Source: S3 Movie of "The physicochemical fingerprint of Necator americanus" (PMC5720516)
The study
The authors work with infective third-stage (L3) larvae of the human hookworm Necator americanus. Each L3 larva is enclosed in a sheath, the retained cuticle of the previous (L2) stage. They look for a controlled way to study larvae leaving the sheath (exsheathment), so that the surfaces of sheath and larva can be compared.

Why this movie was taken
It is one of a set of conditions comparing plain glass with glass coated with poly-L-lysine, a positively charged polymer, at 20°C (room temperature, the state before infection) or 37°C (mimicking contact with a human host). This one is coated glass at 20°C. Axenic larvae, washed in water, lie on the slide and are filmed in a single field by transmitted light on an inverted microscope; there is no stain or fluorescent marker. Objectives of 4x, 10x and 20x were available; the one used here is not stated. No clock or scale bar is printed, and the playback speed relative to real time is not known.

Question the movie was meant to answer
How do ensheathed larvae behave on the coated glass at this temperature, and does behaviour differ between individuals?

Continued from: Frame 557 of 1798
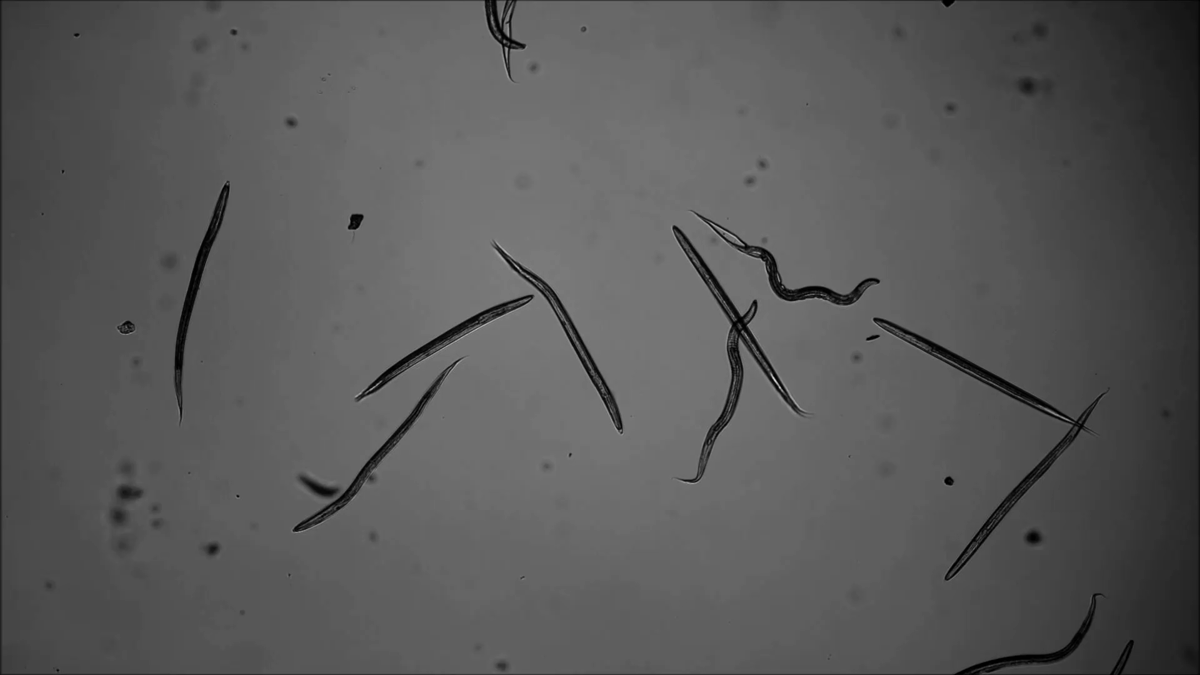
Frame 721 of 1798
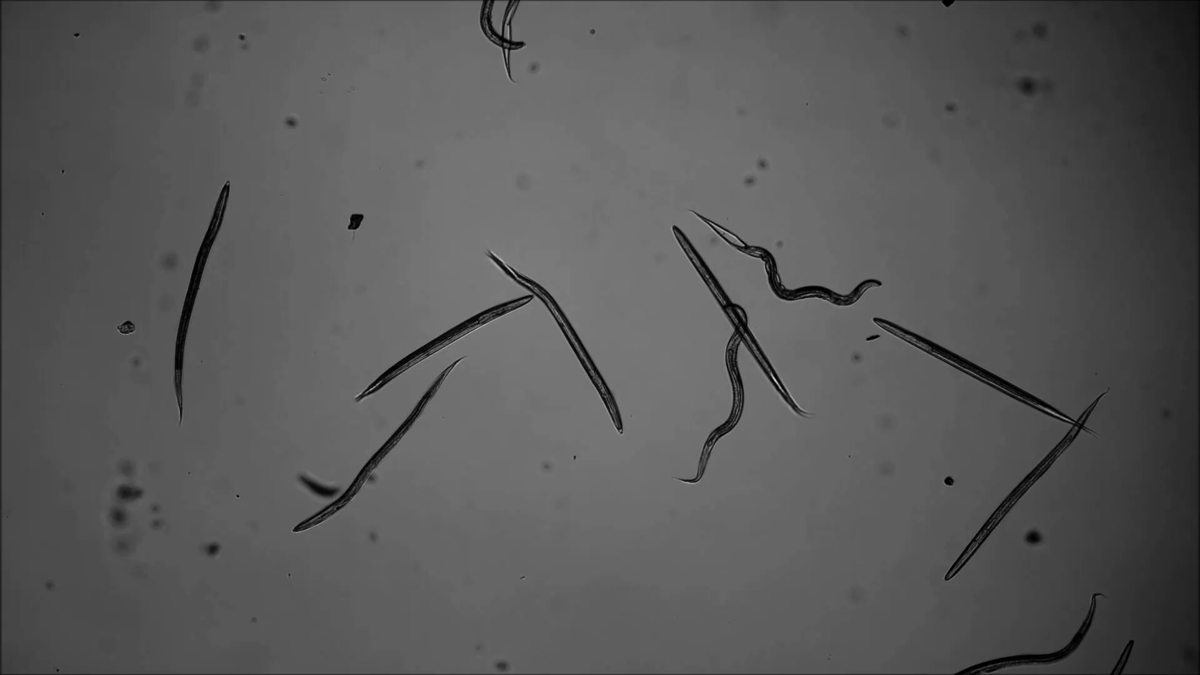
The larva crossing its straight neighbour first straightens its presumed head, then curls it back into a tight hook that ends lying over the neighbour. The curl develops steadily over the later two-thirds of the interval and in the plane of view, so longitudinal muscle along the inner side of the front end is probably shortening strongly. Its mid-body meanwhile bows much further toward the neighbour, to more than twice its earlier depth, so head curl and body bend build up together. The hooked sheath tail stays put, so bending both front and middle still gives no propulsion.

The kinked larva's presumed tail swings further from the crossing pair until its body comes to lie against the blunt head of the bowed larva, and then stops. Contact may have blocked the swing, or the muscle may simply have reached its limit; the bowed larva does not respond. The strongly bent larva curls its presumed head a little more early on and then holds it, while the larva at the upper edge bows further outward around its unmoving sheath tip. The other straight ones hold still, and none visibly exsheaths.

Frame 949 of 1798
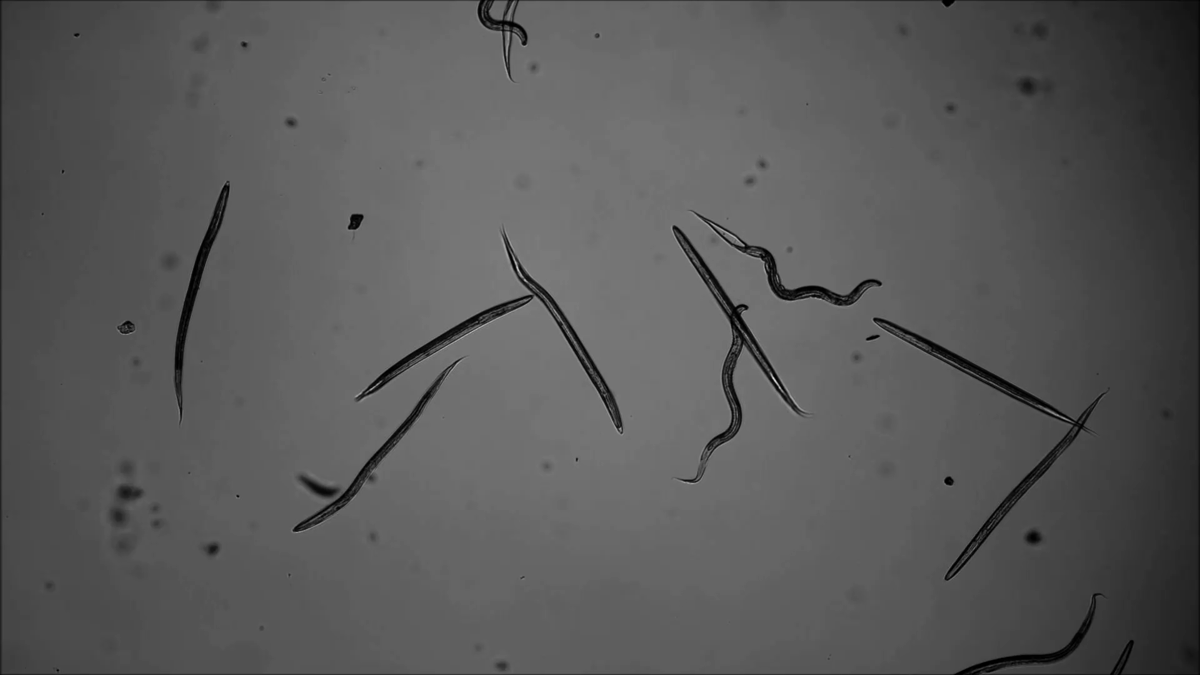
The larva with the kinked rear body reverses its long, slow swing, but not by opening the kink. Its presumed tail moves steadily back toward the crossing pair, mainly over the later two-thirds of the interval, because a second bend of opposite sense forms just behind the first, giving the rear an S shape. The first bend stays strong beside the head of the bowed larva. Simple recoil would have flattened it, so muscle on the opposite side of the hindmost body is probably now contracting. Late in the interval the clear gap at its head end begins to widen, so the larva is also drawing back inside a sheath whose tip stays put.

The larva crossing its straight neighbour uncurls its presumed head early, keeps it lying along or across the neighbour, and then pushes out a small hook beyond it late on. Its mid-body bow deepens further until roughly mid-interval, then stops growing while its crest shifts a little toward the tail, as a slow body wave would. The hooked sheath tail stays put, so it still gains no ground. The larva at the upper edge turns its curve into an S-bend around its fixed sheath tip, probably by contracting opposite muscles in adjacent stretches.

The strongly bent larva and the other straight ones hold still, and none visibly exsheaths.

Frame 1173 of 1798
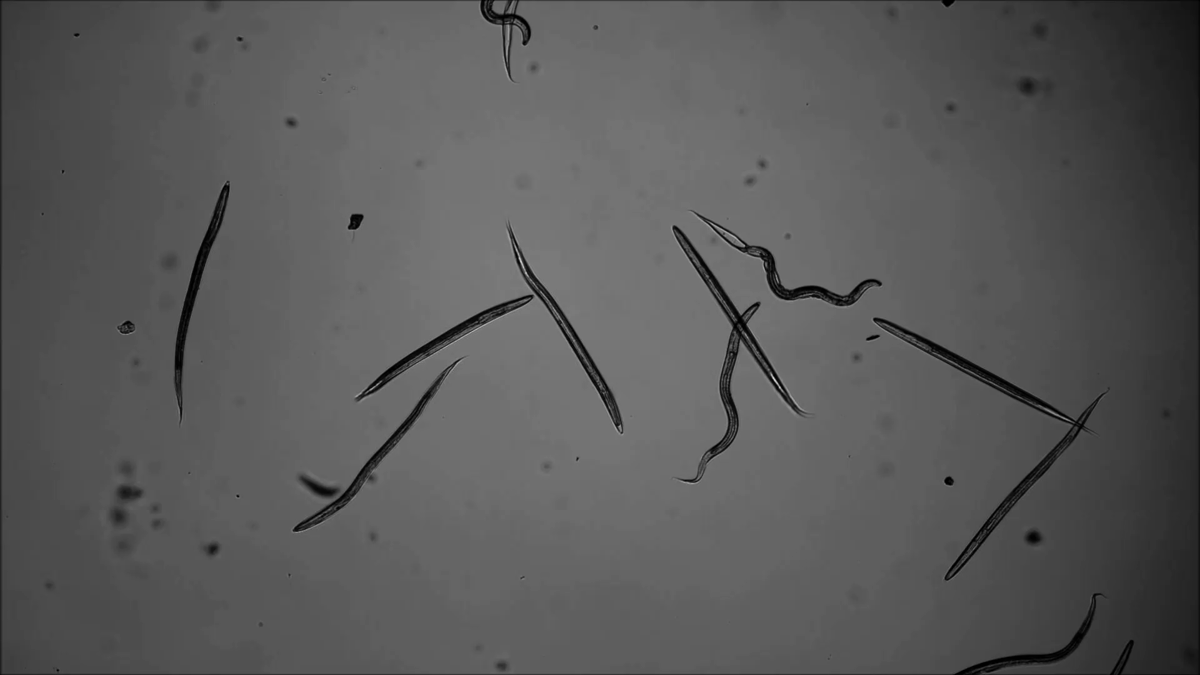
The larva crossing its straight neighbour bends its presumed head to both sides in turn. It first tightens the hook toward the neighbour's tapered end until the head lies over that neighbour. Then it swings outward, curls the opposite way, and finally straightens into a slender tip beyond the crossing. Because the curl changes sides, longitudinal muscles on opposite sides of the front end are probably taking turns to shorten; recoil alone would only return the head toward one resting shape. The mid-body bow keeps its depth while its crest slips slightly further toward the tail, then stops. In C. elegans, bends that travel from head to tail drive crawling and swimming (PMC4277086); here the bend creeps only a short way and the hooked sheath tail stays put, so it gives no travel. The neighbour neither shifts nor flexes as the head sweeps across it; it could be resting, held or dead.

The kinked larva withdraws its head further from the tip of its sheath, until a clear cap about 2-3% of its length is left, and then stops. Both bends in its rear flatten as this happens, with little further tail swing. The sheath's head tip does not move, so the larva has slid backwards within a held sheath, the reverse of the direction needed to exsheath. The strongly bent larva and other straight ones hold still, and none visibly exsheaths.

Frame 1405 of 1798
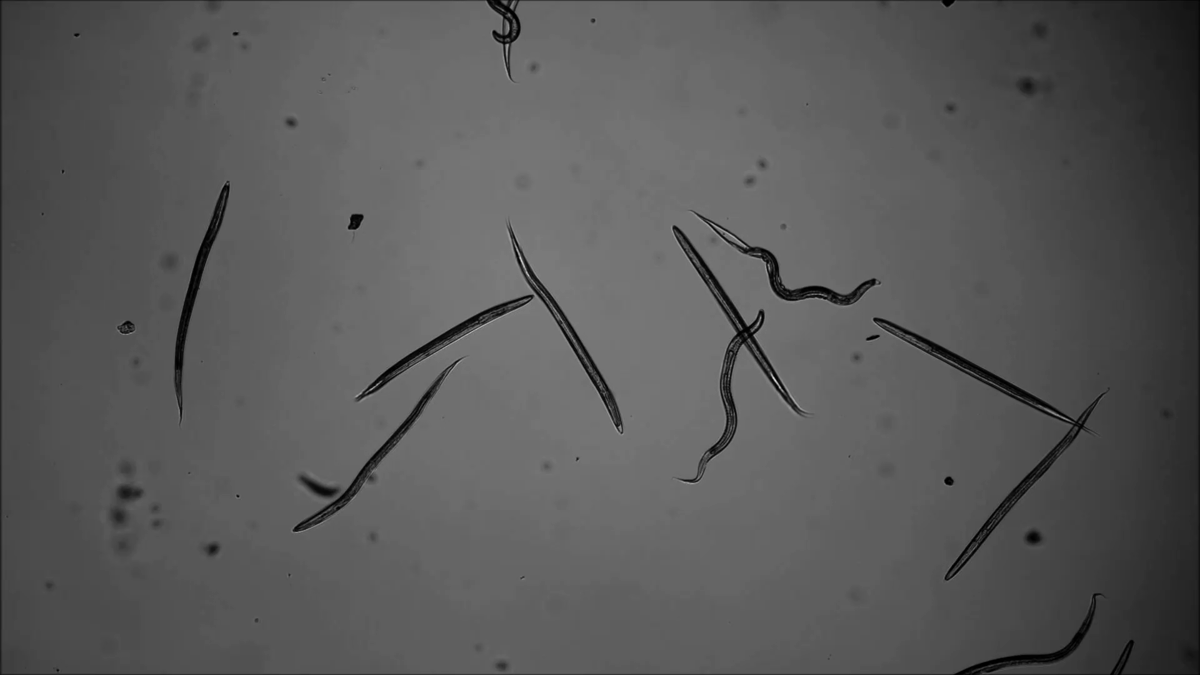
The larva crossing its straight neighbour repeats its two-sided head bending, so this looks like a recurring motor pattern rather than a single escape attempt. Its presumed head curls steadily toward the neighbour's tapered end until it lies over that body, then swings back and hooks the opposite way in the last third. Longitudinal muscles on opposite sides of the front end are probably alternating again. The mid-body S-bend and hooked sheath tail barely change, so the bending still yields no travel.

The strongly bent larva ends its long stillness late on: its presumed head straightens slightly and a clear cap, about 2% of its length, opens at the tip. The contents of its mid-body and the junction with the empty tail sleeve shift at about the same time, while the outline of the sheath hardly changes. Together these favour the larva drawing back inside its sheath over a tilt of the head alone. This is not exsheathment, since the sheath looks unbroken and the movement is away from its front.

The larva at the upper edge curls its free end late across its unmoving sheath tip. The kinked larva has nearly stopped moving but keeps the clear cap at its head, and the other straight ones stay still.

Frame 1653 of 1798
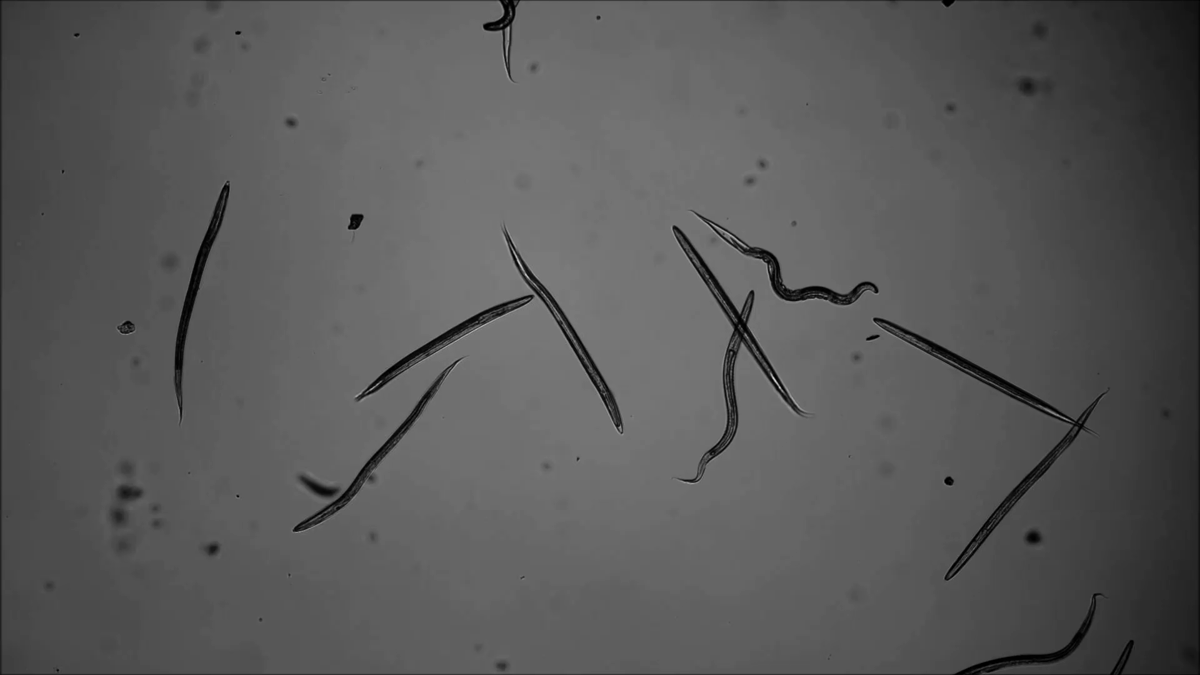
The strongly bent larva slides back and forth inside its sheath. Early on, a slender pointed tail pushes into the formerly empty tail sleeve and lies slanted across it, while the clear cap persists at the head, so the whole larva has shifted backwards. Later the head curls from nearly straight into a hook and the cap disappears, and the tail starts to swing back along the sleeve wall. The sheath's own outline stays put throughout. Body-wall muscle probably drives this, with the larva working against a sheath that is held still.

The larva crossing its straight neighbour releases its head hook. The tip swings steadily into line with the front of its body, mostly in the first half, then barely moves. It does not curl to the other side this time, so relaxing muscle with elastic recoil could account for it. The hooked sheath tail stays put and the larva still gains no ground.

The kinked larva's presumed tail makes a small shift away from the crossing pair again, early in the interval, and keeps the clear cap at its head. This second change of direction favours muscle activity over one-way recoil. The larva at the upper edge uncoils from across its fixed sheath tip. The other straight larvae remain still, and none visibly exsheaths.

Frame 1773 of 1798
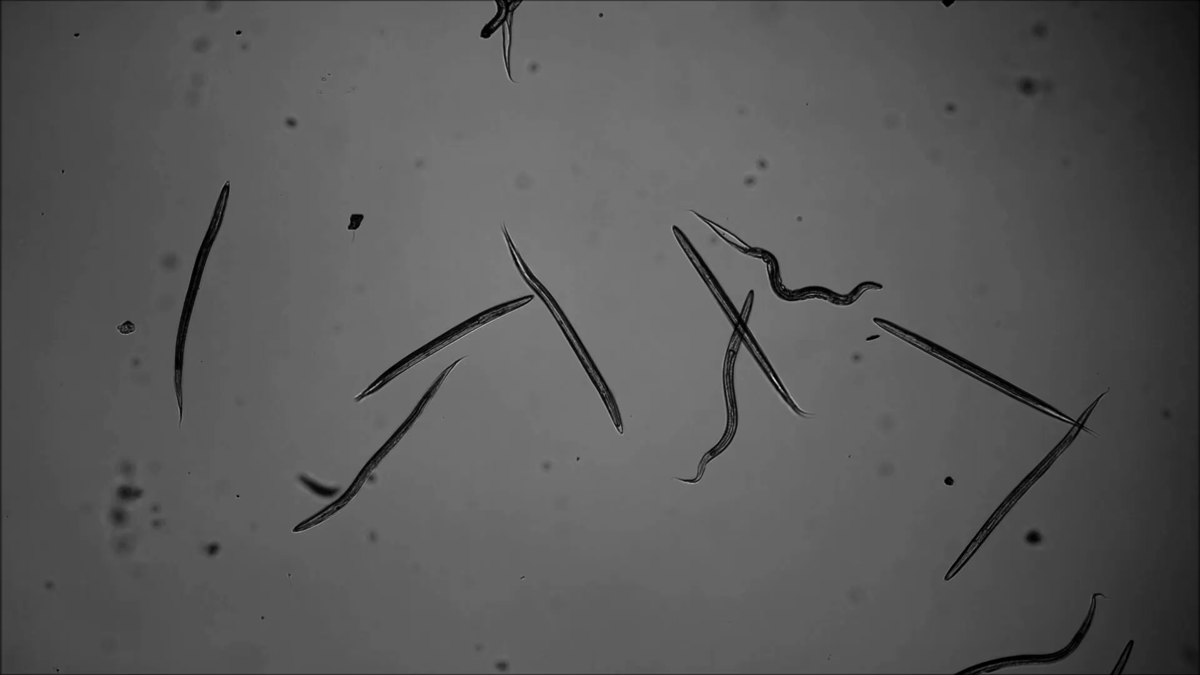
The strongly bent larva completes its move forward in the sheath: its tail withdraws from the sleeve in the first half of the interval, leaving it empty again. Its head hook holds for most of the interval, then opens quickly near the end, leaving the tip pointing outward. Muscle along the inner side of the curl probably relaxes, with elastic recoil or opposing muscle straightening the front. The sheath outline and mid-body bends stay put, so the larva has shuttled within its sheath without travelling or leaving it.

The larva at the upper edge also opens its curled free end late, into a straighter end lying beside its unmoving sheath tip. The larva crossing its neighbour is now quiet, having kept its extended front and S-bend throughout, which fits activity in bouts. With the front in line and paler than the body behind, the narrow dark band just behind the crossing can be placed: it lies a little over a quarter of the way back from the head, so it is probably the junction of pharynx and intestine rather than a fold or a crease in the sheath.

The kinked larva, its head still set back from the sheath tip, and the other straight ones hold still. None visibly travels or exsheaths.

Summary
Infective *Necator* L3 larvae bend by shortening longitudinal muscle on one side against a pressurised body and elastic cuticle, inside the retained L2 sheath. Five of about twelve larvae, some partly outside the field, moved; none crawled away or visibly exsheathed. Times are frame numbers because playback speed is unknown.

The larva crossing a straight neighbour swung its mid-body one way from 205 to 274, held and slowly tightened that bend, then reversed it abruptly at 487–500. From 521 to 850 a bow toward the neighbour grew in its mid-body, and by about 1110 the crest had crept a short way toward the tail. Meanwhile its presumed head bent to both sides (521–1405), then extended by 1653 and rested. Its hooked sheath tail stayed put throughout. A second larva slowly swung its presumed tail about one rear bend (about 310–655), then brought it back by adding an opposite bend behind the first (721–949). Its head drew back from the sheath tip, mainly at 870–1100, and stayed there. The strongly bent larva flexed its head to both sides (265–389), then slid backwards in its sheath and forwards again (about 1320–1720). The larva at the upper edge coiled and uncoiled beside a stationary empty sheath tip, and one at the lower edge eased a bend before 225 and then stopped. Alternating bends favour muscle activity in bouts, probably with some elastic recoil.

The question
The movie answers this partly. Individuals clearly differ: compare frames 1, 305, 521, 949, 1480 and 1773, where one larva repeatedly bends its middle and head, one swings its rear, two others flex mainly a free end, one moves only briefly, and about seven hold the same posture. On this coated glass at 20°C, active larvae bend in place and two slide within sheaths that do not move with them, which fits sheaths held by the surface. The freely swinging tail shows that any grip is uneven, and weak bending could look the same. In the companion film on plain glass at 20°C the larvae in view bend broadly and several change position, which fits a restraining effect of the coating. With one field per condition and different animals, that is suggestive only. The movie cannot give rates, or show whether still larvae are resting, stuck or dead.

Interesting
1. *Larvae shuttle inside a stationary sheath.* One head withdrew by about 2–3% of body length and stayed back (870–1173 onward); another larva opened a clear cap at its head, pushed its tail into the empty sleeve, then moved forward again (1320–1720). I am confident of the sliding. Whether it loosens the sheath before exsheathment is a guess. Test: follow the head and tail gaps of single larvae on coated and plain glass while warming them from 20 to 37°C.

2. *A rear bend that gains an opposite partner.* The tail's return (721–949) came from a second bend behind the first, formed while the body lay against another larva's head. This could be separate muscle action, or a body and sheath buckling against an obstacle as the larva slid back. I am confident of the shape, unsure of the cause. Test: image muscle and sheath at high magnification with and without contact, and with a reversible paralysing drug.

3. *A body wave that stalls.* In the crossing larva, head bends alternated repeatedly while the mid-body bow crept tailward only a short way and then stopped (850–1110), the tail staying fixed. In C. elegans, bends travelling from head to tail drive crawling and swimming (PMC4277086), so this may be an undulation blocked by a held sheath; it could also be probing. Confidence in the stall is moderate, with one animal. Test: track body curvature in ensheathed and exsheathed larvae on coated and plain glass, adding host cues.

